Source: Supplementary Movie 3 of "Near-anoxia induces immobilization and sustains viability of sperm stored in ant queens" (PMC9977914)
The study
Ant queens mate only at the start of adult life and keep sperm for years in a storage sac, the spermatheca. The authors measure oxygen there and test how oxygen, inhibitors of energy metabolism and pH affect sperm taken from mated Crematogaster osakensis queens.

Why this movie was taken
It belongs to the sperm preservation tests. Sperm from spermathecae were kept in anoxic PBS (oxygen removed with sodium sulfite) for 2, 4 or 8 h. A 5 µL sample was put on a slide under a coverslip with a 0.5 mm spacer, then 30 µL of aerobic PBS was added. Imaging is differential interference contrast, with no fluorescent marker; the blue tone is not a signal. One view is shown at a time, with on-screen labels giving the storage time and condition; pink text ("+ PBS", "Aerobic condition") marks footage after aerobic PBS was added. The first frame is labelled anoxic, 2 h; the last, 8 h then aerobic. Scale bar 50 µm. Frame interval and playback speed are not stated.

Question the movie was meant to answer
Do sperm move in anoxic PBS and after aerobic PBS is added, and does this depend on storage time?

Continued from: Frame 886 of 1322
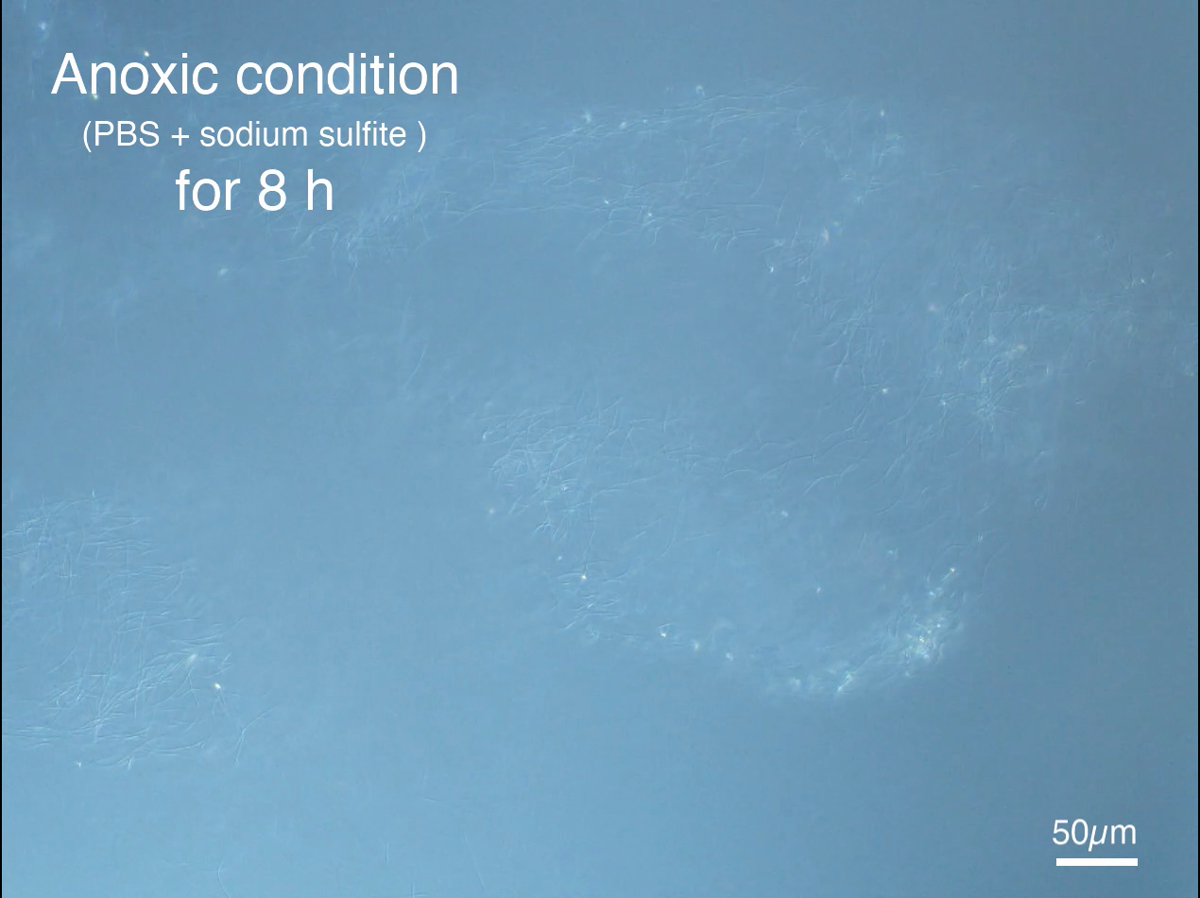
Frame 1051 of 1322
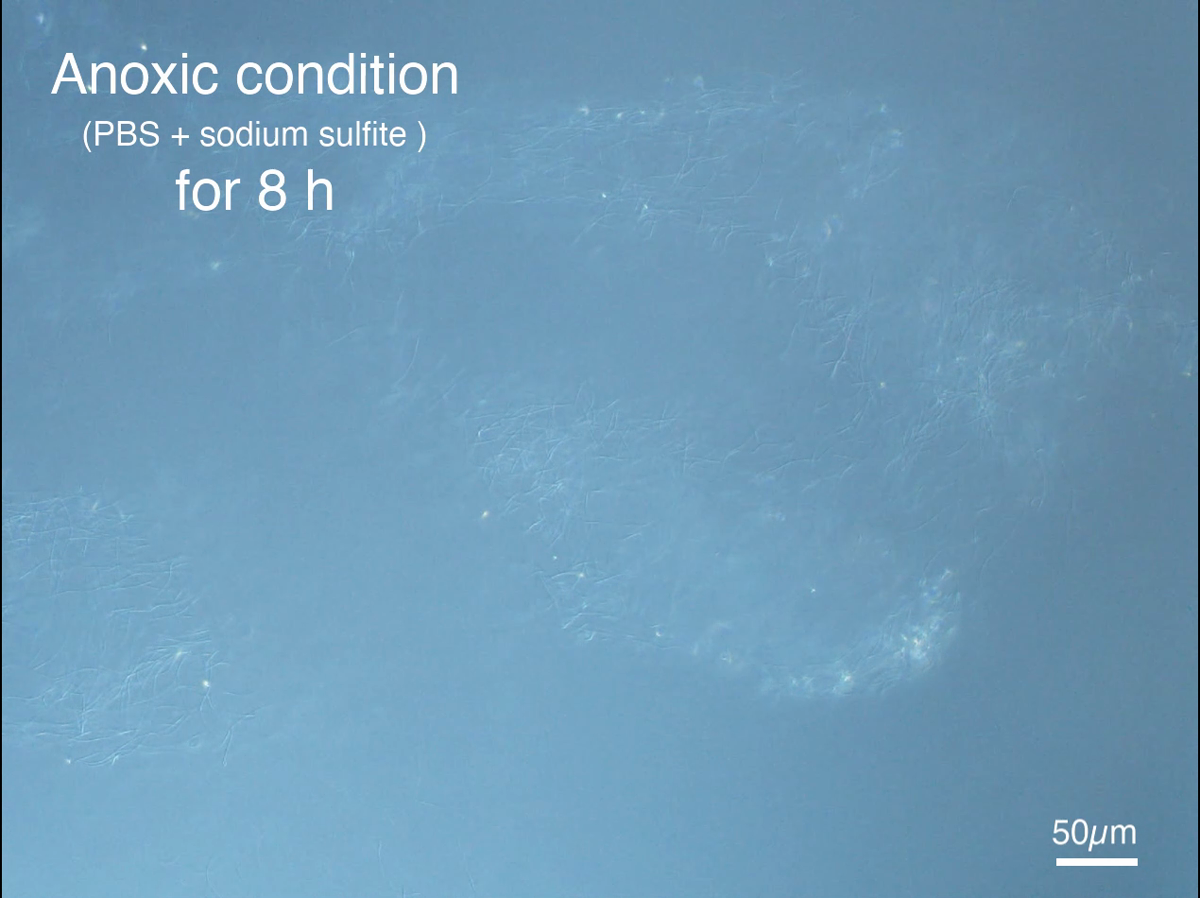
The sperm show no visible beating after 8 h without oxygen, and this longer run supports the impression from the first few frames. Tails and bright specks shift together by only about 1 to 8 µm, slowly and steadily, with the most movement in the separate clump. The curved band and clump keep their outlines, and no cells visibly swim into the PBS between them. Such graded drift fits passive flow or settling. The forked pair at the clump's edge has blurred while other tails have sharpened, probably from a slight focus change, so weak twitching could be missed.

The sperm are therefore about as quiet as at 2 and 4 h, so no beating has been seen at any storage time while oxygen is withheld and sulfite is present. The tails have not visibly fragmented, but stillness now carries more doubt: the 4 h sperm did not visibly restart in aerobic PBS, and longer ATP shortage could have run down ion gradients or damaged mitochondria further. Only the response to aerobic PBS can separate lasting rest from lost function.

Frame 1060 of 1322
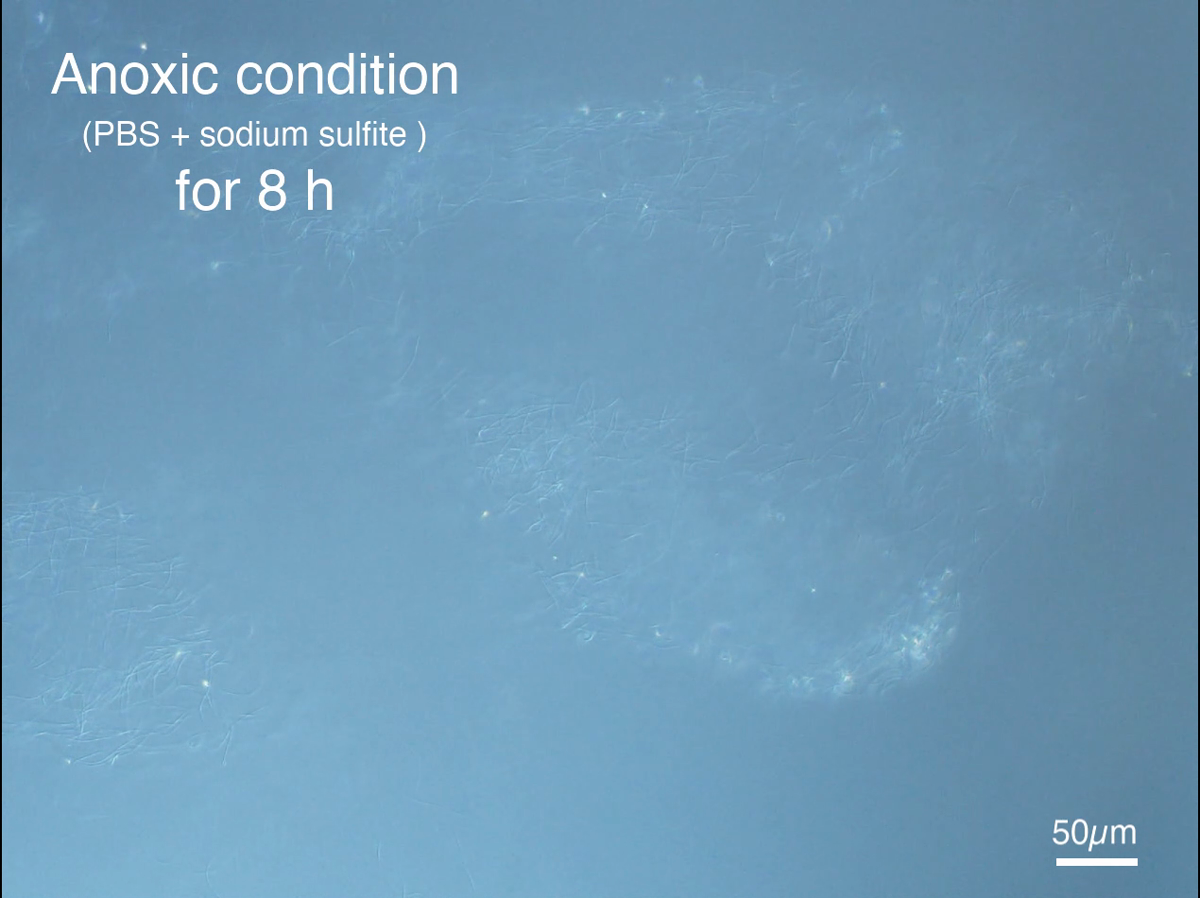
The 8 h sperm remain at rest. At the edge of the curved band, single tails reaching into open PBS, including one that ends in a small loop and a crossed pair nearby, keep their shapes and places, and the bright specks hold still to within about a micrometre. Tails in the aerobic 2 h sample were redrawn over a similarly short run, so beating that vigorous should have shown here if the clips play at comparable speeds. Weak twitching in the blurred parts could still be missed.

The held curves may offer a hint about the axonemes. In other sperm, sudden ATP loss can lock dyneins onto their microtubules in rigor, freezing bends in place, but relaxed tails pressed by neighbours could also stay curved, so this movie cannot tell which applies. Most visible tails are not tightly coiled, as osmotically swollen sperm often become, giving no sign of widespread swelling, though subtler membrane damage would not show.

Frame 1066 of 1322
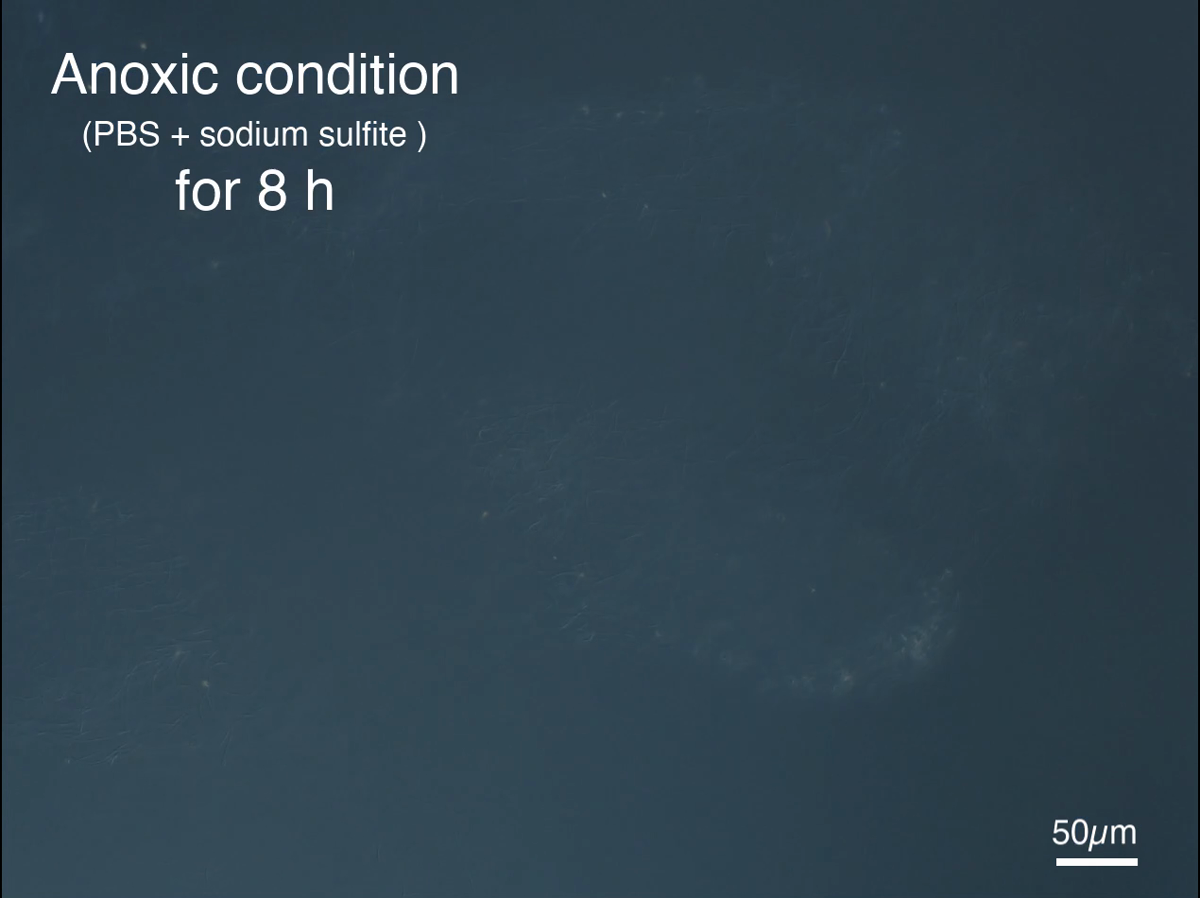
The 8 h sperm show no detectable change: the clip is fading out, so the vanishing tails are lost contrast, not cells leaving or breaking down. While they can still be seen, the tails fanning from the edge of the separate clump keep their bends, and the bright specks beside them hold their places, though the fade would hide weak twitching.

The 8 h anoxic clip therefore ends without visible beating, as the 2 h and 4 h clips did. Because stillness looks alike at all three times, it says little about how much function each population has kept. Sperm that had lowered their ATP demand along with its supply could still restart, whereas sperm whose ion gradients or mitochondria had failed would look just as quiet. If damage builds up with time without oxygen, the response to aerobic PBS should be weaker, slower or limited to fewer cells than after 2 h.

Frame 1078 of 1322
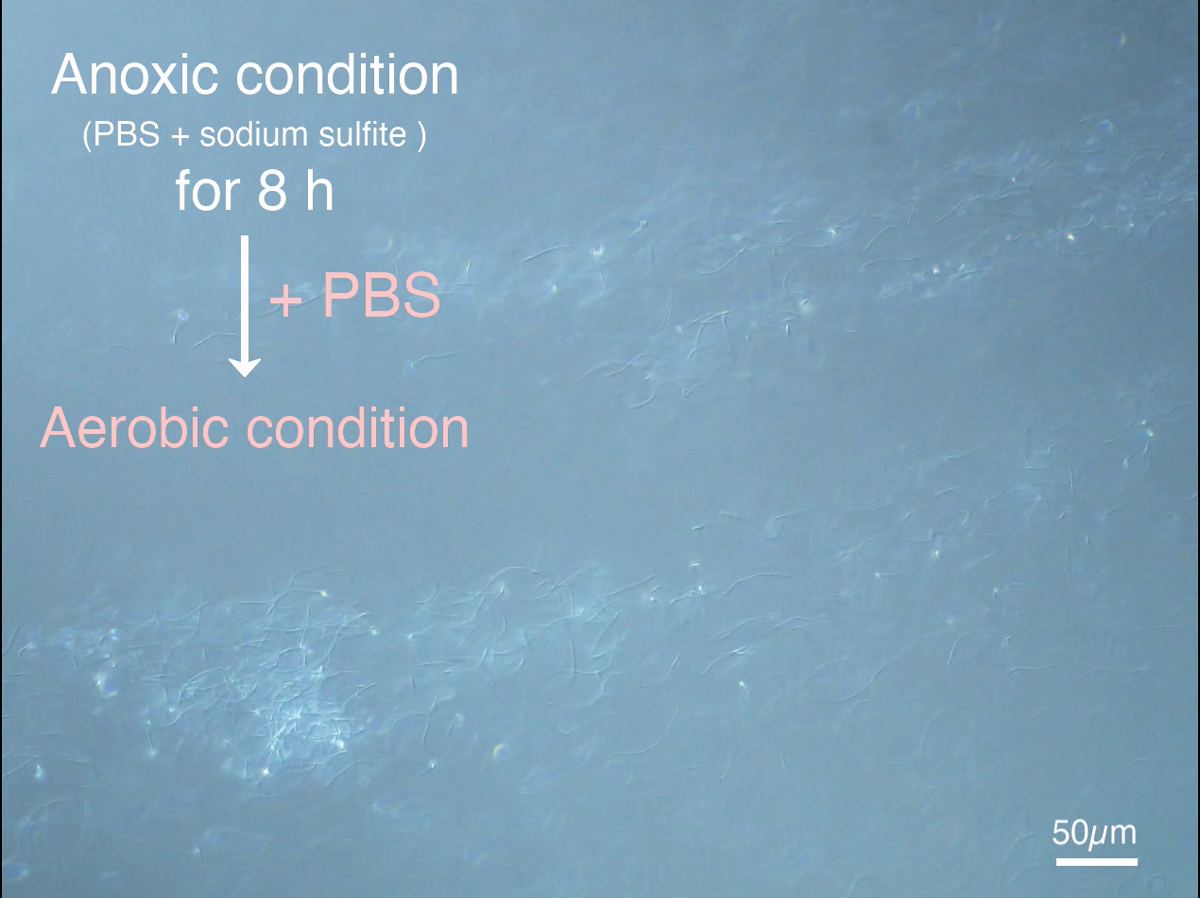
The 8 h sperm have now received aerobic PBS, and they lie in two loose, roughly parallel streaks separated by sparsely populated fluid, with one dense knot remaining in the more crowded streak. The rearrangement happened off camera, possibly in another part of the sample. The drawn-out streaks probably reflect shear from the inflowing PBS, so the loosening is not evidence that tails have revived.

Beating is not yet established: the bright specks hold their places to within a few micrometres and several tails beside them keep similar curves, while small differences in finer tails are hard to separate from the brightening view. Single tails still look like continuous threads, so 8 h of anoxia followed by dilution has not caused obvious mass breakdown.

This is the hardest test of reversibility. If mitochondria can still respire and membranes still hold ion gradients, renewed ATP should let dyneins redraw the tail pattern. The sparse margins of the streaks should reveal that more clearly than the knot.

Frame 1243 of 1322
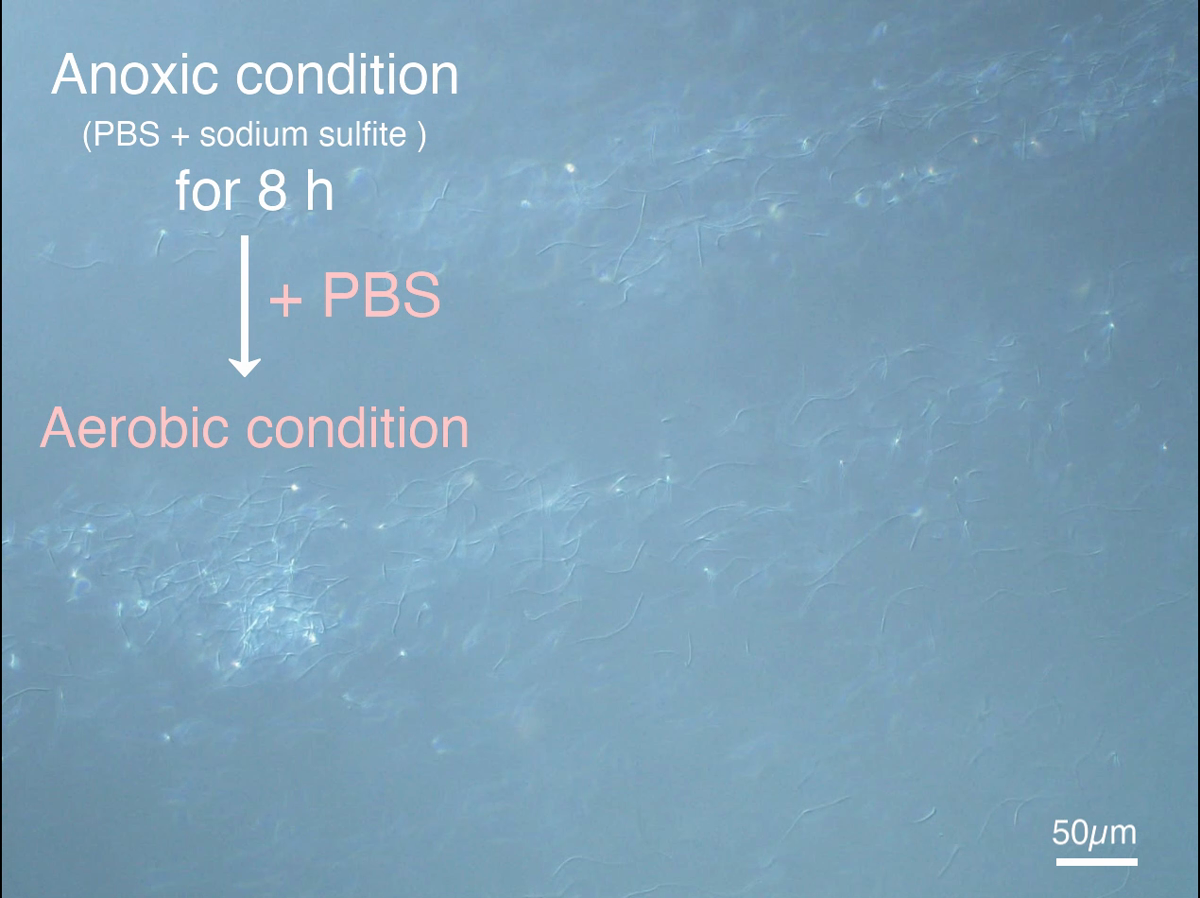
The 8 h sperm show no visible beating in aerobic PBS. In the dense knot, in the loose meshwork around it and along the sparse streak margins, single tails can be followed, and they keep their bends and crossings relative to nearby bright specks throughout the interval. The whole population meanwhile drifts at a steady pace, by about 50 to 75 µm, with the streak containing the knot travelling farthest. Because tails and specks travel together with their spacing held, this is flow or settling carrying silent cells, not swimming. A few tails sharpen or fade with small focus changes.

Crowding is an unlikely reason for the stillness, since tails in the sparse margins are as rigid in shape as those in the knot. As after 4 h, the added oxygen does not visibly restart the dyneins, whereas the 2 h sperm moved. The likeliest reading is that long ATP shortage, or long contact with sulfite, has left mitochondria, ion gradients or axonemes unable to respond. Leftover sulfite consuming the oxygen, or a recovery slower than this clip, could also explain it. The thread-like tails look intact, so any damage is not gross breakdown, and death is not shown.

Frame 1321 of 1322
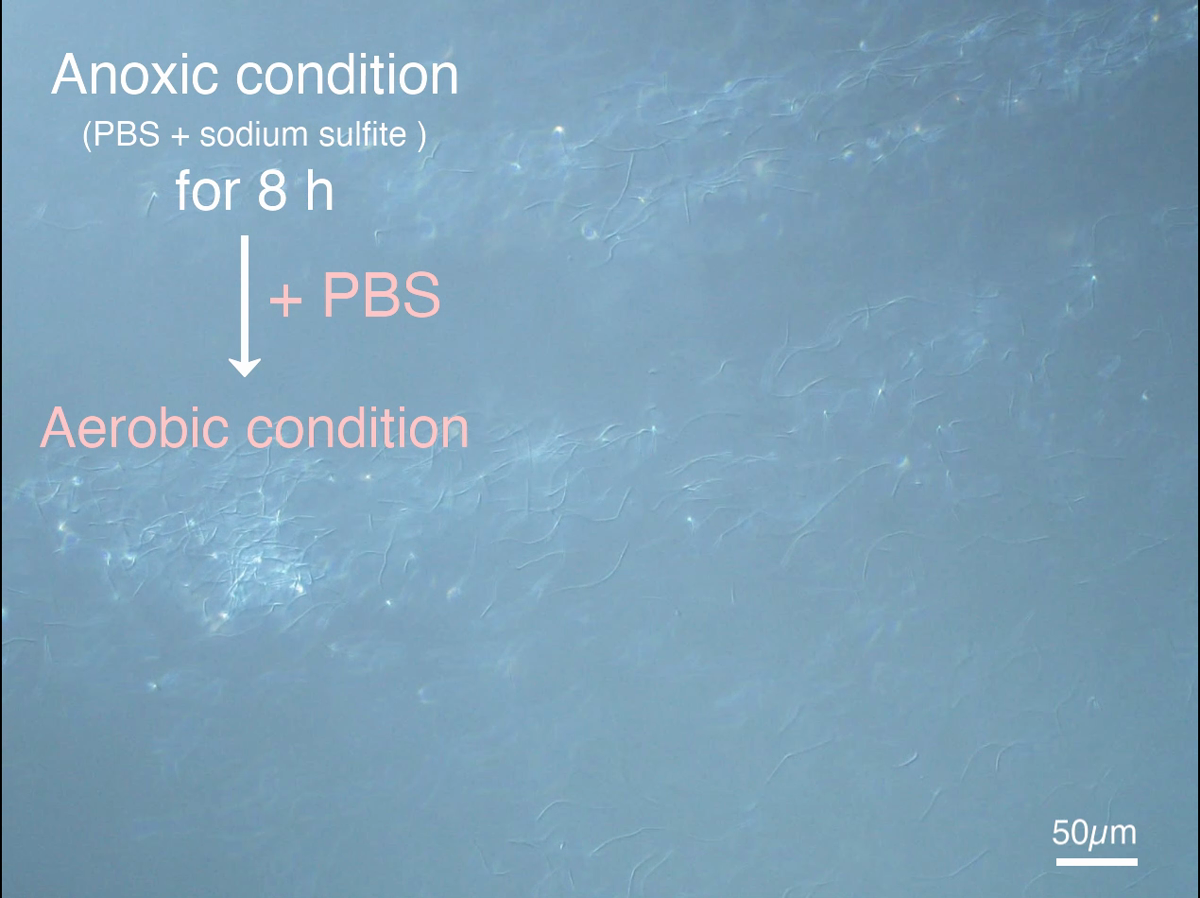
The 8 h sperm stay still in aerobic PBS until the movie ends. Tails in and above the dense knot keep the same bends and crossings relative to nearby bright specks, as do a gently curved tail beside the knot and a few in the opposite streak. All are simply carried along, and only slight refocusing alters their contrast. No patch of active cells stands out, although a rare or faint twitch could be missed.

The population as a whole is still drifting steadily, by about 23 to 34 µm. The knot holds together and specks around it keep their spacing, so flow, not swimming, explains this travel.

Across the movie, sperm stay still without oxygen at 2, 4 and 8 h, but only the 2 h sperm visibly beat after aerobic PBS. That fits reversible rest at first, with respiration resupplying the dyneins, followed by loss of the ability to respond between 2 and 4 h. Whether lack of ATP, sulfite exposure or incomplete return of oxygen is responsible cannot be told here, nor whether the silent cells are dead. One field per condition also leaves differences between samples open.

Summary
Ant sperm swim when dynein motors burn ATP to bend the tail's axoneme. Respiration needs oxygen to make that ATP; glycolysis does not, but plain PBS normally supplies no sugar.

Without oxygen, sperm lay in dense, overlapping swaths or clumps and showed no visible beating after 2 h (frames 1–202), 4 h (442–628) or 8 h (886–1066). Tails kept their bends and crossings from moment to moment while slow flow or settling carried them a few micrometres, up to about 15 µm at 4 h.

After aerobic PBS, sperm lay more loosely, but this loosening happened off camera and inflow could explain it. Only the 2 h sperm then visibly beat: their tails were redrawn within a few frames while nearby specks drifted slowly (220–412), with little collective progress. The 4 h (640–856) and 8 h (1078–1321) sperm were carried along by steady drift, of up to about 40 and 75 µm over the longest runs, yet their tails kept their shapes as in anoxia. The likeliest explanation is that early stillness is reversible rest, ended when respiration resupplies the dyneins, and that the ability to respond is lost with longer storage in anoxic sulfite PBS. Real durations are unknown because the frame interval is not stated.

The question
In anoxic PBS, sperm showed no visible beating at any storage time, most clearly in frames 1–202, 442–622 and 886–1060. After aerobic PBS, they moved after 2 h (220–412) but not visibly after 4 h (640–856) or 8 h (1078–1321), so in this movie recovery does depend on storage time. Independent tail movement at 2 h was about twice that in anoxia and similar to the aerobic control in Supplementary Movie 2; at 4 and 8 h it stayed close to the anoxic level. Weak or rare twitching could be missed, each condition is one field, and the time since PBS was added is not given. Sulfite was diluted as oxygen returned, so oxygen's role at 2 h is not isolated, and the silent 4 h and 8 h sperm are not shown to be dead.

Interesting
1. Response to aerobic PBS disappears between 2 h and 4 h, although tails still look intact (frames 220–412 against 640–856). In honeybees, stored sperm can make ATP without oxygen from glyceraldehyde-3-phosphate (PMC5238380); PBS may lack the fuels that support sperm in the spermatheca. Sulfite damage is the main alternative. Confidence in the difference is high for these fields, low for its cause. Storing sperm under nitrogen without sulfite, with and without such substrates, and staining viability and mitochondrial potential would test it.

2. Silent tails keep curved shapes, even in open PBS at 8 h and after oxygen returns (frames 1060 and 1078–1321). Dyneins might be locked in low-ATP rigor, or the tails might simply be relaxed and curved. My confidence in the held curves is high, in rigor low. Measuring tail stiffness and ATP, and adding ATP to permeabilized sperm, would separate these, and would show whether the axonemes themselves still work.

3. Beating 2 h sperm gain little ground (frames 220–412). Neighbours may entangle them, or plain PBS may lack cues for progressive swimming; in leaf-cutting ants, secretions of the queen's reproductive tract raise sperm swimming performance (PMC5134051). Confidence is moderate for the lack of progress, low for its cause. Diluting sperm to single cells and adding spermathecal fluid would help.

